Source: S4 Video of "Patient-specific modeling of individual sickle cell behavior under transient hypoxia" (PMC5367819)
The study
The authors combine microfluidic experiments on red blood cells from sickle cell disease patients with particle-based computer simulations, to study how single cells move through capillary-like channels when oxygen is changed.

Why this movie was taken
It is one of the experimental recordings (not a simulation) used to follow one sickle red cell, called "Sickle 2, exp". Cells flow in a PDMS microfluidic channel with periodic obstacles; the gaps between obstacles are microgates 15 µm long, 4 µm wide and 5 µm high, about the size of the smallest capillaries. Experiments were run at 37°C; in the hypoxic condition oxygen falls from 20% to below 5% within 15 s and is then held at 2%. No fluorescent marker is described; the purple tint and the yellow band at the bottom are not explained. Single panel. The patient sample, treatment (with or without hydroxyurea), cell density fraction, frame interval and oxygen level at each frame are not stated; no scale bar or clock is visible in the frames supplied.

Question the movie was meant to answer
How does an individual sickle red cell move, and in what orientation, in a channel with microgates?

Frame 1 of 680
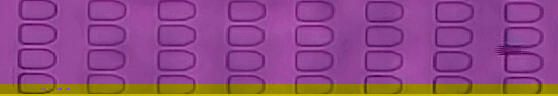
The system is a sickle red cell being pushed by flow through an artificial capillary bed: rows of PDMS posts whose 4 µm slits, about half the diameter of a resting red cell, stand in for the tightest capillaries. A healthy red cell passes such gaps because it has no nucleus, its hemoglobin is fluid, and its spectrin-backed membrane has surface to spare, so it folds and elongates. In sickle cell disease, deoxygenated hemoglobin S exposes a sticky valine contact and polymerizes into stiff fibers, which can distort the cell and keep it from folding. A rigid, elongated cell may then pass only if flow turns its long axis into the gate; if it meets the gate crosswise it may lodge. That link between stiffness, shape and orientation is what the experiment probes.

At this moment one red cell is already running through a slit in the last post column: its dark, streaked body lies along the slit and protrudes at the posts' flat ends. The streaks are two instants interlaced in one frame, so the cell is moving fast and its true outline cannot be read. The other visible gates are empty and none is plugged. Nothing here yet reveals the oxygen level or whether hemoglobin has polymerized.

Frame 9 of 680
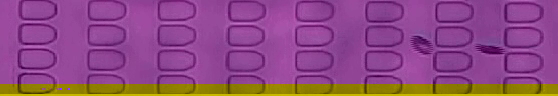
Two red cells are squeezing single file through the same lane of gates. Flow runs from the last post column toward the first, and cells enter each slit at the posts' rounded ends. The leading cell clears two successive gates without lodging. Inside the second gate it lies stretched along the slit, but once out it is shorter, broader and tilted to the flow. The follower, just leaving its first gate, is still slender and nearly aligned with the flow.

The leader's change suggests it deforms in the gate and partly recovers, as the stretched spectrin network and bending membrane pull back. A stiff, elongated cell could instead simply turn as flow fans out behind the posts. Quick passage argues against a blocking amount of hemoglobin polymer, but cannot tell us the oxygen level: a sickled cell can also pass when aligned.

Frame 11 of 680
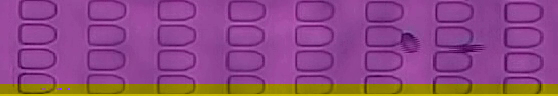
The two red cells now meet their next gates in different postures. The follower slips lengthwise into its second gate without a visible pause: already slender and aligned with the flow, it needs little turning to fit the slit. It covers roughly twice the leader's distance over this interval, and its longer combing also fits higher speed, because the same fluid must move faster through a narrower passage. That combing exaggerates its length, so real stretching cannot be judged.

The leader has slowed in the wide space and reached the rounded nose of a post, slightly off the gate's axis. It is compact and turned more across the flow, so it has not kept a slender, aligned shape between gates. Flow diverging around the nose probably exerts a torque on it, but contact with the post could also turn it. To pass, it must now rotate or fold into the slit; neither has happened yet, and a brief slowdown is not evidence of hemoglobin polymer.

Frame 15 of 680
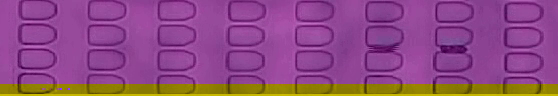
The leader gets through by deforming: it draws one end into the slit while its rear still drapes over the post's nose, then lies stretched along the gate. Interlacing may exaggerate that bend by blending two instants, but the cell was much broader than the slit before entry, and a channel only 5 µm high leaves little room for a flat disc simply to turn on edge. It probably folded and elongated, pushed by the pressure drop across the gate, which argues against a rigid, polymer-filled interior and favors true deformation over simple turning after the first gate.

The follower, by contrast, has almost stopped inside its gate. Its combing has nearly gone and it barely advances, so its smooth entry, which I read as easy passage, did not mean quick transit. Close contact with the walls probably adds drag, and the leader's partial blockage downstream could weaken the flow behind it. Stiffness is possible, but its fit along the slit does not prove it.

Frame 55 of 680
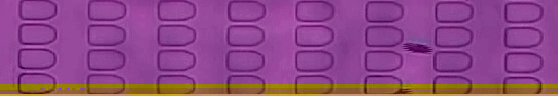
The two red cells differ sharply in transit: the leader clears five more gates at an almost even pace and leaves the array, while the follower stays lodged in one gate, then comes free near the end of the interval. The leader emerges oblique from its last gate, so it keeps fitting narrow slits without holding one aligned posture, as expected of a deformable cell.

The follower nearly fills its slit and shows no clear advance or change of shape while held. It remains stuck long after the leader has moved on, which weakens my suggestion that the leader's partial blockage slowed it. Wall friction, adhesion or a stiff interior could each balance the driving pressure; release probably came when that balance tipped, through unseen creep or a pressure change. Once out, it is still elongated and only slightly tilted, which hints at stiffness, perhaps from hemoglobin polymer, though combing exaggerates its length. Alignment alone, then, did not guarantee quick passage.

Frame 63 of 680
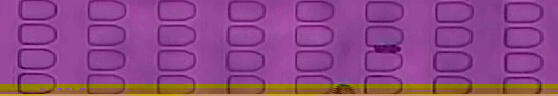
The follower gets into its third gate quickly and then jams there. Within a frame or two of being free and slightly tilted it lies straight in the slit, and from then on it creeps forward barely, if at all, with its front short of the exit and its rear near the rounded entrance. Easy entry followed by arrest has now happened in two successive gates, so a single sticky or misshapen slit is a poor explanation; the cause more likely lies in the cell. Its flanks press both walls, so friction there, a stiff interior or membrane adhesion could balance the driving pressure.

A third red cell, partly cut off, runs in the outermost lane two lanes from the follower. It clears a gate in the same post column meanwhile and looks compact and arched afterward, as a deformable cell might. Flow has therefore not stopped, though local blockage may divert it around the follower. At rest and free of combing, the follower spans about seven tenths of the post length, little shorter than before entry. That fits a naturally elongated, poorly deforming cell, but does not prove hemoglobin polymer.

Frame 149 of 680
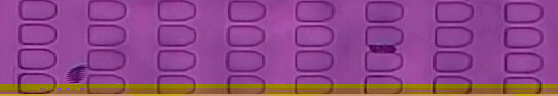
The follower's creep dies away until it is lodged, while two other red cells pass by. It advances by roughly a tenth of the post length, mostly early in the interval, then holds with its front just short of the exit and its length unchanged. The movement I doubted in my last note was therefore real but temporary.

The two passing cells show how soft cells steer. Each comes down the outermost lane, meets a post's nose off-axis, arches over it and slides into the lane beside the follower's, the first near the sixth gate, the second after a short stall near the fourth. Each is stretched in the slits and broad again beyond them, and at the last column each slides back to the outermost lane. They take about eight frames per gate there, against six for the leader, so driving pressure persists and the arrest is local to the follower. Such repeated reshaping suggests a fluid interior, although combing blurs the outlines. Both first lane changes lead toward the follower's lane, downstream of its plug, so flow refilling that lane could draw them in; simple off-axis hits could do the same.

In the follower, wall friction or adhesion probably now balances the push. Progressive stiffening by hemoglobin polymer is possible, but a constant shape cannot show it, and oxygen remains unknown.

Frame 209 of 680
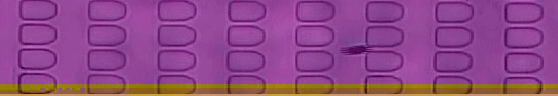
The follower breaks loose from its third gate after a long hold, so the arrest was reversible. For most of the interval it neither advances nor changes length. It then shoots out within the last few frames, heavily combed by speed, its rear just leaving the slit. The lack of visible creep until shortly before release weakens my idea that slow creep freed it from the second gate. Sudden slip after a motionless hold fits static friction or membrane adhesion giving way once the driving pressure exceeds the grip, though a small pressure pulse or brief softening could do the same. No passing cell is seen to trigger it.

This hold lasted several times longer than the one in the second gate. Hemoglobin polymer could be stiffening the cell, but a tighter slit or weaker flow could also explain it. The follower emerges slender and only slightly tilted, without the leader's rounding, which again suggests poor deformability; however, it has had almost no time to recoil.

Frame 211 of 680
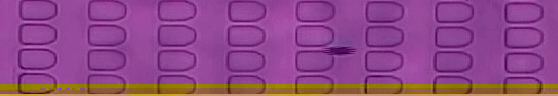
The follower crosses the open space and lines up with its fourth gate, showing that its long hold in the third left it free to turn. Its front already lies between the rounded post noses, and the slight tilt it had on release is nearly gone, with the cell now almost parallel to the slit. Flow converging on the gate probably turned it: the front is drawn into faster fluid while the rear trails, pulling an elongated body into line.

The cell stays slender and does not visibly broaden in the gap, whereas the leader was already compact and tilted soon after leaving a gate. This adds modest support for a stiff, naturally elongated cell that passes by aligning more than by folding. Slow membrane recoil could look the same over so brief a crossing, and combing still blurs its true length. Since easy entry has twice ended in arrest, its alignment here does not predict passage.

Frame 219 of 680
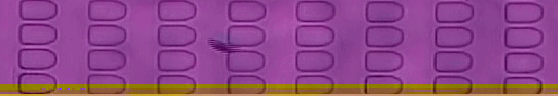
The follower now passes two gates in a row without lodging, taking about four frames per gate, so its earlier arrests were not an inevitable result of its size or shape. This weakens my view that the cause lies mainly in the cell: slightly tighter slits, a lower driving pressure or temporary adhesion could have held it. Softening as hemoglobin polymer melts is also possible, but oxygen is unknown.

Between gates the follower swings about 30° across the flow, its front toward a post's nose, then within about two frames is nearly straight and entering the slit. While oblique it stays about 11 µm long and 4 µm wide, much as it measured at rest in the slits, so it passes largely by rotation, with converging flow and perhaps contact with the nose turning it. As it leaves the fifth gate, its front again veers to the same side. The bend seen there comes mostly from interlacing two instants: taken singly, the body is nearly straight and its tilt is growing, from about 13° to 26°. The cell therefore behaves much like a rod that flow turns, though slight flexibility cannot be excluded.

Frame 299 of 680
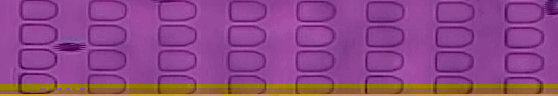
The follower flips end over end on its way into the sixth gate and then jams for a third time. Its front, already veering, swings up against a post's nose until the body stands about 70° across the flow. Two frames later the former front is the trailing end and the former rear lies in the slit. The tilt had been growing steadily in one direction and a pale hollow stays with the end that reached the nose, so a flip is much likelier than a swing back, though the crossing itself falls between frames. Contact probably pins one end while flow sweeps the free end into the gate, as expected of a stiff, elongated body.

It comes to rest with its leading end somewhat past halfway along the slit and its rear still tilted and protruding between the noses. There the broad part probably has to fold or compress further to enter. The cell keeps its shape, length and position through nearly the whole hold, so the push was not enough to deform it.

It then frees itself late, clears the seventh gate quickly and lines up, slender, with the last. Whether it deformed or slipped at release is unseen. A cell crosses several gates in an outer lane meanwhile, so flow continues. Because the leader cleared this same lane easily, I gave the cell's own properties too little weight last time: a stiff interior or an adhesive membrane now seems likelier, with orientation at entry perhaps deciding which gates catch it. Hemoglobin polymer remains unproven.

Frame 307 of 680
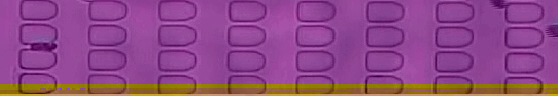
The follower jams for a fourth time, now in its eighth and last gate. It drives about two thirds of its length into the slit within one frame, slows sharply, then stops with its front roughly three quarters of the way along and its rear between the post noses. It arrived slender and nearly aligned, so my suggestion that orientation at entry decides which gates catch it looks weaker.

The cell's body fills the slit while its narrower rear angles slightly toward one post. Unlike in the sixth gate, the broad part is already inside, so wall friction or adhesion, perhaps with limited compressibility, probably holds it. The angled rear could be a true bend or a fixed, irregular shape; it does not change during the hold.

Another red cell meanwhile clears its first gate in an outer lane, so flow persists. Repeated arrest where the leader passed easily favors a stiff or adhesive follower, without proving hemoglobin polymer.

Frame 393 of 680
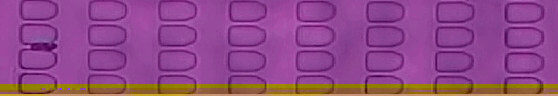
The follower stays lodged in its last gate throughout this interval, with no visible creep, turning or change of shape. Its front remains about three quarters of the way along the slit and its rear between the post noses, so the driving push and the wall's grip are still balanced.

The neighbouring lane provides a useful comparison. A single small red cell crosses seven gates there at about six frames each, except where it meets a post's nose off-axis at the fourth gate and takes about ten. It is compact each time it appears between gates. At the last column it does not use the slit beside the follower: it veers away into the outermost lane and leaves by the next slit over. Because the open spaces connect the lanes, slits in that column should feel a similar pressure drop, enough to drive one cell through but not the other. This strengthens the case for a stiff or adhesive follower, although a tighter slit remains possible and hemoglobin polymer unproven. The swerve may reflect flow dividing around the plug, but the two earlier cells also changed lanes at this column before it was plugged.

Another cell, partly cut off, advances in the outermost lane, so traffic bypasses the plug. Once these cells leave, none remains to report the flow.

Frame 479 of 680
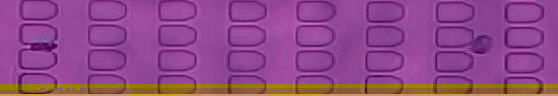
The follower stays wedged in its last gate with no visible creep, turning or reshaping, while newly arrived red cells show that the push persists; my concern that no cell would remain to report the flow is answered. One cell arrives arched over a post's nose in the first column. Probably the same cell then runs thin along the outermost lane at about six or seven frames per gate, slower only around that first obstacle. That is close to the earlier neighbour's pace, so the driving pressure has not noticeably fallen. The balance holding the follower is therefore probably set by its stiffness or its grip on the wall, not by fading flow.

A second, plump cell presses against a nose at the array entrance, and what is probably that cell next appears round beyond the first gate. Being far wider than the slit, it must have folded or stretched to pass and then largely recoiled, as expected of a fluid interior and an elastic spectrin network. It now approaches the next gate in the follower's own lane.

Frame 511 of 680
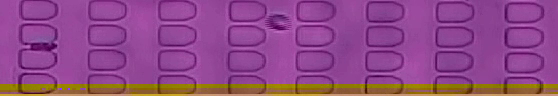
A plump red cell shows how a soft cell can escape a bad approach. It leaves its second gate in the follower's lane but drifts sideways and meets the next post's nose nearly head-on, where it almost stops. At rest and free of combing, it is round and about half a post length across, or roughly 8 µm, as expected of an ordinary disc lying flat.

Its leading side then molds to the nose and takes on a cupped shape as the cell slides toward the neighbouring lane. It passes that gate with a thin trailing end, is compact again beyond it, and clears another without an obvious stop. A membrane that indents, stretches and recoils implies a largely fluid interior, so poor alignment delays this cell only briefly.

The follower remains lodged, unchanged. Its plug probably did not cause the lane change: it lies several columns downstream, and the connected spaces even out pressure. An off-axis exit is likelier.

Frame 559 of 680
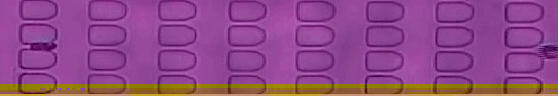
The plump red cell finishes its run without lodging, while the follower stays wedged and unchanged in its last gate. The plump cell clears two more gates about eight frames apart and the second-last about six frames later, looking broad and rounded in each open space. At that second-last gate it has a narrow front in the slit and a forked outline at the post noses, probably a membrane draped and folding into the gap, though combing could create the fork. It then avoids the slit beside the follower: it slides over a nose into the outermost lane, is cut off while in that slit and reappears beyond the last column. The earlier neighbour took the same detour, so flow dividing around the plug may help carry cells away, although cells changed lanes at this column before the plug formed.

The array then holds no other visible cell until another arrives at the first column, in the follower's lane, its front meeting the edge of a nose. The follower does not shift when traffic comes or goes, so passing cells seem to matter little. Stiffness or wall grip still best explains its arrest, while hemoglobin polymer remains unproven.

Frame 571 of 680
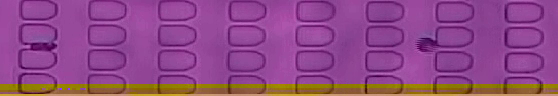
The newly arrived red cell reshapes quickly through two gates in the follower's lane without stopping, including the second gate, where the follower first jammed. It lies thin along the first slit, then within two frames is broad and rounded again, about half a post length across the flow. That width is little affected by combing, so the quick spread fits an elastic membrane and spectrin network recoiling around a fluid interior.

It slows in the open space, where flow is weaker, and meets a post's nose off-axis. Its front is drawn into the slit while its rear drapes over the nose; it then thins along the gate and rounds up once more on leaving. It covers one gate spacing in about eight frames, matching the earlier plump cell, so the driving push persists.

The follower stays lodged and unchanged in its last gate. Easy passage where it once stuck makes an unusually tight second slit an unlikely cause of that arrest, and points again to the follower's stiffness or adhesion.

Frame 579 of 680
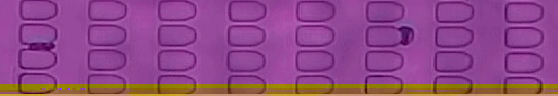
The latest red cell is caught against a post's nose and flattens over it, almost exactly where the earlier plump cell stalled. It leaves the second gate quickly, drifts to the same side, and meets the nose within about four frames. It then nearly stops: its length along the flow shrinks by about a quarter, its front becomes cupped, and one end begins to hook toward the neighbouring lane. Flow dividing around the nose probably presses both sides of the cell forward while the post holds its middle, so a soft membrane drapes until one side wins. Because two cells have now veered alike here, local streamlines may matter more than the chance off-axis exit I suggested; a downstream resistance from the plug could contribute.

The follower slips about a twentieth of a post length, or 0.8 µm, deeper into its last gate in a single step at the end of the interval, after its long hold. A step rather than a creep fits a grip that fails briefly, as friction or a patch of adhesion might, and then catches again. If more steps follow, its grip is starting to yield, but the cause is unclear.

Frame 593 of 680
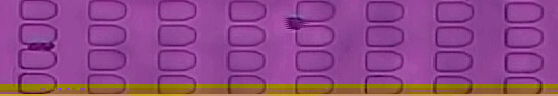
The red cell that was draped over the post's nose resolves its stall by sliding into the neighbouring lane: within about two frames it arches over the nose with one end in that slit, and it soon leaves the gate broad in front with a thin tail. The earlier plump cell made the same lane change, which favors local streamlines as the cause.

At the next gate, its front is narrow inside the slit while its rear is still wide; it then lies thin along the slit, and on exit the front widens well beyond the slit while the rear remains thin. The narrow part is always the part inside the gate, so the shape is set by local confinement, not by a fixed, rigid outline. That implies a largely fluid interior and quick elastic recoil. About nine frames separate the two exits, so the driving push persists.

The follower advances no further, so its slight creep in my last note did not mark a lasting release; the grip still holds.

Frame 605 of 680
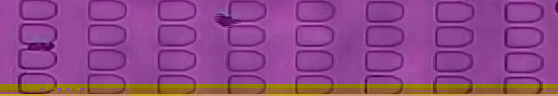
The red cell passes one more gate in the neighbouring lane, but it is slower and shows the first signs of stiffening. It fills out within about two frames of leaving the last slit, then meets the next post's nose with one flank, slows, and slides toward the gap. Its front thins into the slit while its rear still hooks over the nose, and the rear then follows in. On exit the front is broad again and the tail thin, the same posture as one gate earlier.

This cycle takes about twelve frames, against about eight for the previous gate. Peeling the draped membrane off the nose probably costs part of that time. Between gates, however, the cell now looks lumpier and about a tenth darker than when it rested on the earlier nose, whereas the previous plump cell stayed pale and rounded along a similar path. In other transient-hypoxia assays, sickled red cells are told from unsickled ones by odd shapes and a dark, coarse texture [PMC11008125]. Early polymerization of hemoglobin S is therefore a reasonable guess, though blur and a folded posture can also darken a cell, and it still fits the slit.

The follower stays lodged and unchanged in its last gate, while another cell, partly cut off, appears upstream of the array.

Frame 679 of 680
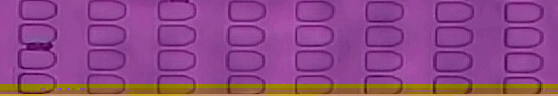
The red cell I followed stops rounding up and lodges, this time in the sixth gate of the outermost lane, partly cut off by the view. After its last exit its thin tail persists as an angular horn instead of recoiling, although earlier it filled out within two frames. It shows about a tenth less area than when it first rounded up, looks distinctly darker, and meets the next nose as a blocky body that barely drapes. It then slides over the nose into the outermost slit, slows over about ten frames and lies still to the end. It can be followed without a gap, so a cell that was soft on arrival has become one that plugs.

Lost recoil, an angular outline and darkening together fit hemoglobin S polymerizing while the cell is in transit, as expected when the delay before sickling is shorter than the transit time. Oxygen is not shown, and adhesion or a poor approach may have helped to trap it.

Another cell runs down the outermost lane at about eight or nine frames per gate, so driving pressure persists; it leaves view in the space just upstream of the new plug, perhaps diverted around it.

The follower remains in its last gate, with no further clear advance, change of shape or release. The movie therefore ends with an elongated, well-aligned cell still held, showing that alignment helps entry but does not ensure transit.

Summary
Flow pushes sickle red cells from wide spaces into slits narrower than a resting disc, so each cell must fold, stretch or turn to pass. Compliance, wall grip, orientation and local flow probably set the outcome. By frame 55 the leader had cleared the array, compact or tilted between gates and stretched within them. The follower kept a length of about 11 µm in and out of slits and moved in jumps: held in its second gate (about frames 13–51) and third (57–205), it passed the fourth and fifth by 219, flipped and jammed in the sixth (223–291), then lodged in the eighth from about 301 and remained there at 679, apart from one 0.8 µm slip near 579. Other cells kept passing, so driving pressure persisted. Softer cells draped over noses and often changed lanes. One of them arrived soft at 559, became angular and dark by about 605, and lodged in the outermost lane by about 629. The follower is probably stiff or adhesive; neither hemoglobin S polymer nor oxygen level is shown directly.

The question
The movie answers this partly. Assuming the follower is the intended "Sickle 2", which is unstated, it moves by stop and go: quick crossings separated by long holds. It usually enters lengthwise, swinging oblique between gates and straightening at the next slit (209–219), with turning more than folding. Before the sixth gate (219–223) its front catches a nose and it most likely flips end over end, entering rear first and jamming tilted. The paper's simulated Sickle 2 (S6 Video) is titled as a flipping motion ending in persistent occlusion, which fits. Alignment helps entry but does not ensure transit: the follower is held lengthwise in the third and eighth gates. In a companion recording (S3 Video), elongated cells also come to rest crosswise against posts. The leader (9–55) and the plump cell (473–539) instead reshape at each gate. Interlacing, one focal plane and unknown oxygen and frame interval prevent reliable measurement of speed or stiffness.

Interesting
First, the follower held still and then slipped suddenly (third gate, about 205–209; sixth, 291–293; a small step at 577–579). Static friction or membrane adhesion may yield at a threshold; a pressure pulse could do the same. Confidence is moderate to high for the stop-and-slip motion, low for its cause. Stepping the pressure, with walls passivated or coated with laminin, would separate these.

Second, soft cells changed lanes repeatedly. Two stalled at the same post and moved the same way (487–499, 575–583), and two avoided the slit beside the follower (355–359, 531–535). Two earlier cells, however, changed lanes at the last column (97–99, 149–151) before it was plugged, so a plug there is not required. A review of work in channels with the same dimensions reports that less dense, deformable cells find ways past obstruction by changing direction [PMC7982466]. Tracer beads with and without a plug would show how much is streamline and how much is cell compliance.

Third, one cell seems to sickle while in transit. It recoils within two frames at 571–573 and 585–587, keeps an angular horn at 605–611, and meanwhile shows about a tenth less area and grows darker, which the earlier plump cell does not. It slows from about eight to twelve frames per gate and then plugs. Dark, coarse texture and odd shape mark sickled cells in similar assays [PMC11008125]. Confidence is high that it is one cell, moderate that it stiffened, low to moderate that polymer is the cause. A faster recording with an oxygen readout, followed by reoxygenation, would test this.

